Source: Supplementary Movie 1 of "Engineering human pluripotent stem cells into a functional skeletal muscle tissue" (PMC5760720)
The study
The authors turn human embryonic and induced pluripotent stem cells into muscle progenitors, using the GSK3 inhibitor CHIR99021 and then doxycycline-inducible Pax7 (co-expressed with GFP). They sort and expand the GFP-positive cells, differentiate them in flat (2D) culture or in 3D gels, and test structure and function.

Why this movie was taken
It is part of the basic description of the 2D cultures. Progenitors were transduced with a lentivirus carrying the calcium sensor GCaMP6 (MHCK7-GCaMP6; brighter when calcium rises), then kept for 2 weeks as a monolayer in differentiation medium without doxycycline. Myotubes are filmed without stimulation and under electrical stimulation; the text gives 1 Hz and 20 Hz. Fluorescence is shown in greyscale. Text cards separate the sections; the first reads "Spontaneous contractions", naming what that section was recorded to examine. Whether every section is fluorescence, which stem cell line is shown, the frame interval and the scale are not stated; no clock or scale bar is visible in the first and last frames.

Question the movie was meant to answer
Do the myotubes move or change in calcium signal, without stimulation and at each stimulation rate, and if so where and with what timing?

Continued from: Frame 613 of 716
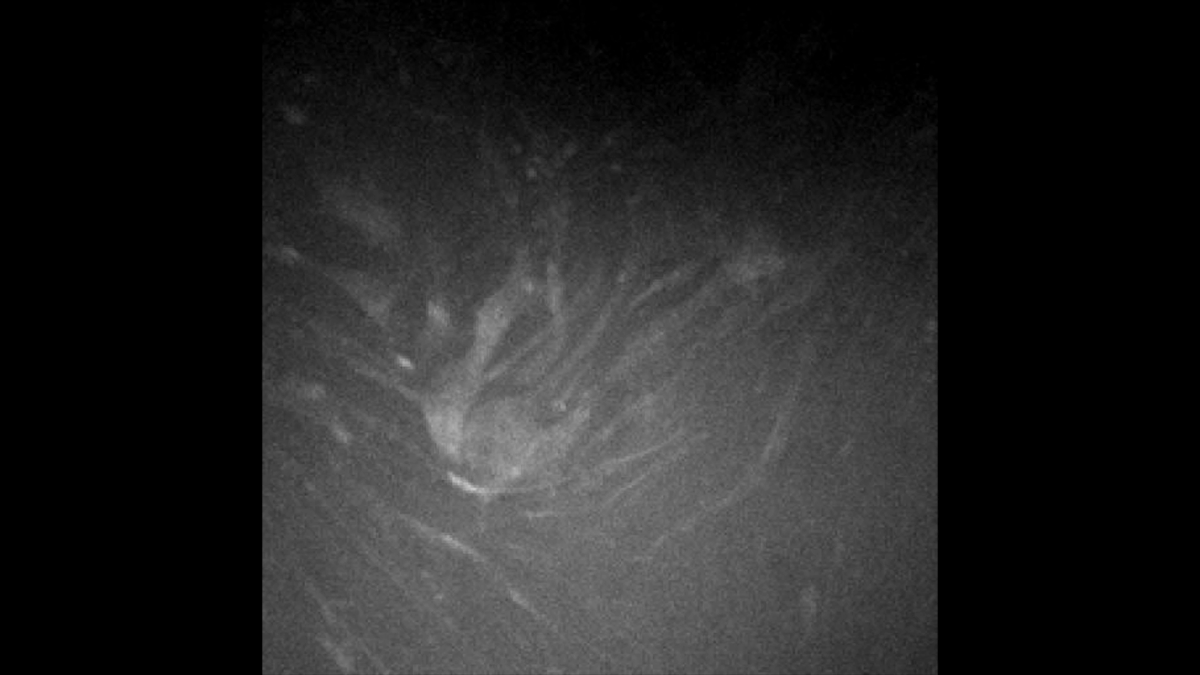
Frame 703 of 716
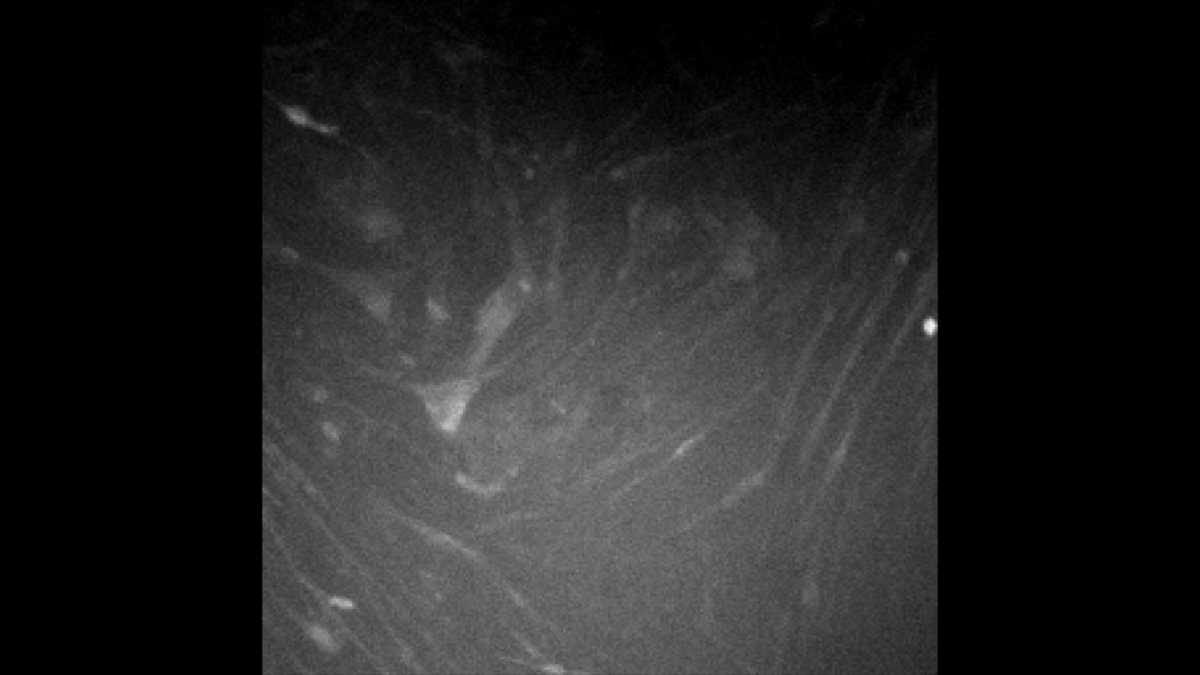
The stimulated myotubes sum their calcium releases into one long, shared response, as expected when 20 Hz pulses outpace SERCA reuptake and GCaMP6's slow reset. The signal of the responding cells climbs to about frame 625, nearly three times the 1 Hz rise even with the fork saturating the image, and holds with no clear dips until about 649. It then falls, reaching half near 673; the mound is nearly dark by 703 while the fork stays bright. The train probably ended, though failing excitation remains possible.

Shortening is now visible. The lower tip of the branched cell's fork draws away from the mound along its own axis between about 613 and 660, while small fixed spots nearby move far less. It does not return as calcium falls, so it may be in sustained contraction or have torn from an anchor. The curved edge cell's near end also draws in slightly and stays.

Not all cells recover. A body already faintly present at the right margin brightens more than tenfold between about 640 and 651 and stays bright, as do bodies at the upper left and lower left from about 620 to 640. Thin cells near the right and lower margins brighten only as the centre fades. Since fixed spots stay sharp, delayed or uncleared calcium is likelier than a focus shift.

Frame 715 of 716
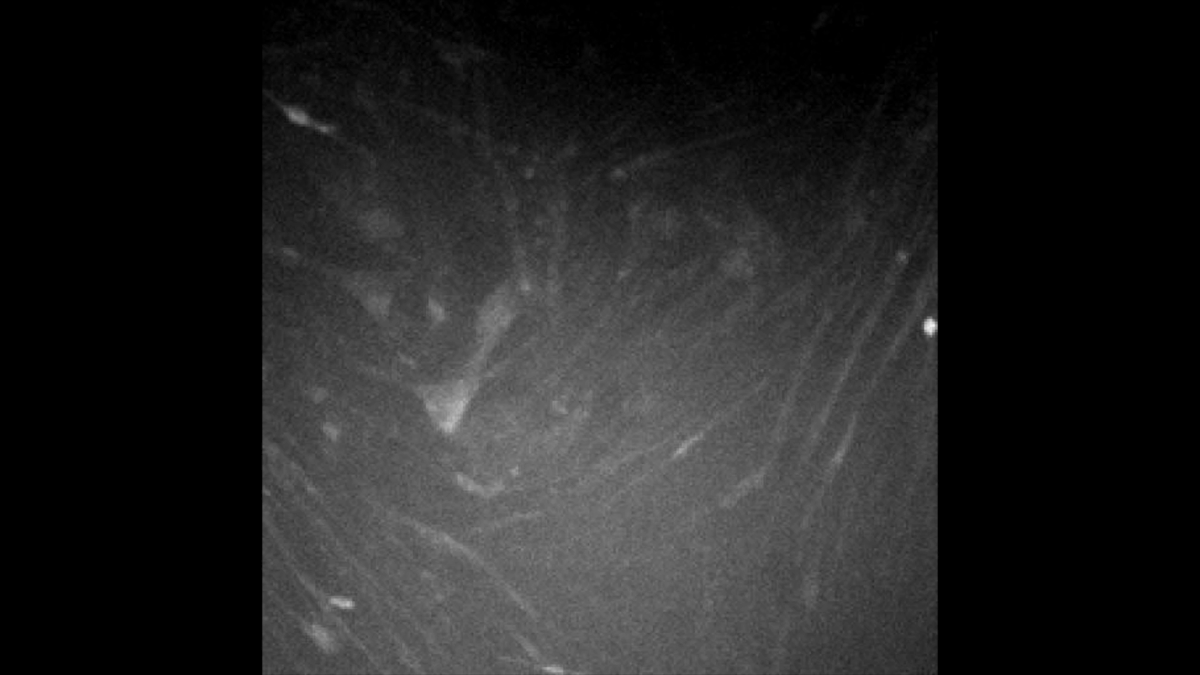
The centrally placed myotubes settle toward resting calcium, but not every cell does. The branched cell, including its fork, dims slightly further, a slow tail that fits the last of SERCA reuptake and calcium leaving GCaMP6. A continuing 20 Hz train in excitable cells would keep driving release, so the train has probably ended, though failed excitation would look the same.

The bright bodies at the right margin, upper left and lower left stay far above their pre-train level, the thin cells near the right margin hold their late signal, and one at the lower margin still creeps up. These cells may be unable to clear the calcium the train let in, perhaps because they are damaged or have weak pumps. The fork also keeps more signal than before the train and remains drawn back from the mound, so recovery of shape is not seen; lasting contraction or a lost attachment could explain that.

Across the movie, unstimulated cells mostly fired at their own times, while stimulated cells responded together: one transient, shown repeatedly, in the 1 Hz section, and one prolonged, apparently fused response in the 20 Hz section.

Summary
Progenitors differentiated for two weeks form a dense sheet of locally aligned, probably multinucleated myotubes. In skeletal muscle, depolarisation makes ryanodine receptors release stored calcium, myosin then pulls on actin, and SERCA clears the calcium. The movie samples this chain in parts.

Without stimulation, phase contrast shows one wide contraction that pulls about half the sheet along its bundles (onset 65, peak 71–73, mostly reversed by 87), then local ones: a strap-like cell (125–142), cells below the right-hand granular region (from 129, peak 137–139), and two faint shifts near the right margin. In the GCaMP6 section, single cells flash at their own times (237–355), and at least three fire repeatedly: a central streak (from 241, 269 and 319), a slender cell (285, 321) and a short, thick cell (295, 341).

Under stimulation, many cells respond together. The 1 Hz section holds one transient (rise at 423, peak near 427–429, half lost by about 440), shown three times: frames 457–535 repeat the 40-frame clip exactly. At 20 Hz calcium rises from 611, holds at nearly three times the 1 Hz rise from about 625 to 649, and falls to half near 673, probably because release outpaced clearance. Several cells do not recover by 715.

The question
The movie answers this partly. Unstimulated myotubes clearly move (59–177) and clearly change calcium (237–355); the flashes lack shared timing, while the first contraction was wide. Stimulated cells across much of the field brighten together, once at 1 Hz and in one prolonged response at 20 Hz (611–703), without clear dips, although ripple at the pulse rate could be too fast to see.

The even 40-frame spacing at 1 Hz comes from looping the clip, so one-to-one following, store refilling and recovery between pulses are not shown here. In the paper's 3D-bundle movie, unrepeated 1 Hz responses do follow one another, about 38 frames apart. No movement is evident at 1 Hz; at 20 Hz the branched cell's fork draws away from the mound (613–660) and does not return. Calcium and contraction were not linked in the same unstimulated cells.

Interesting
First, bodies at the right margin, upper left and lower left brighten in place during the 20 Hz response and stay bright, and thin marginal cells brighten only as the centre fades. Their total light rises severalfold while fixed spots stay sharp, so I favour calcium that is not cleared, perhaps in damaged cells or cells with weak pumps, over a focus change, with moderate confidence. A calcium-insensitive red reporter and a viability dye would test it.

Second, single cells flash independently in the calcium section, yet half the sheet moves at once in the contraction section. Mechanical drag by a few strong myotubes could reconcile these, as could occasional joint firing; confidence is low. Filming calcium and movement together, with and without gap-junction blockers, would separate them.

Third, the fork keeps its retracted shape after calcium falls. Sustained contraction or a torn attachment could explain it; confidence is low. Longer filming, and repetition with a myosin inhibitor, would distinguish them. The fork's brightness late in the 1 Hz fall reflects its high resting glow, since other cells keep a larger share of their rise for longer.

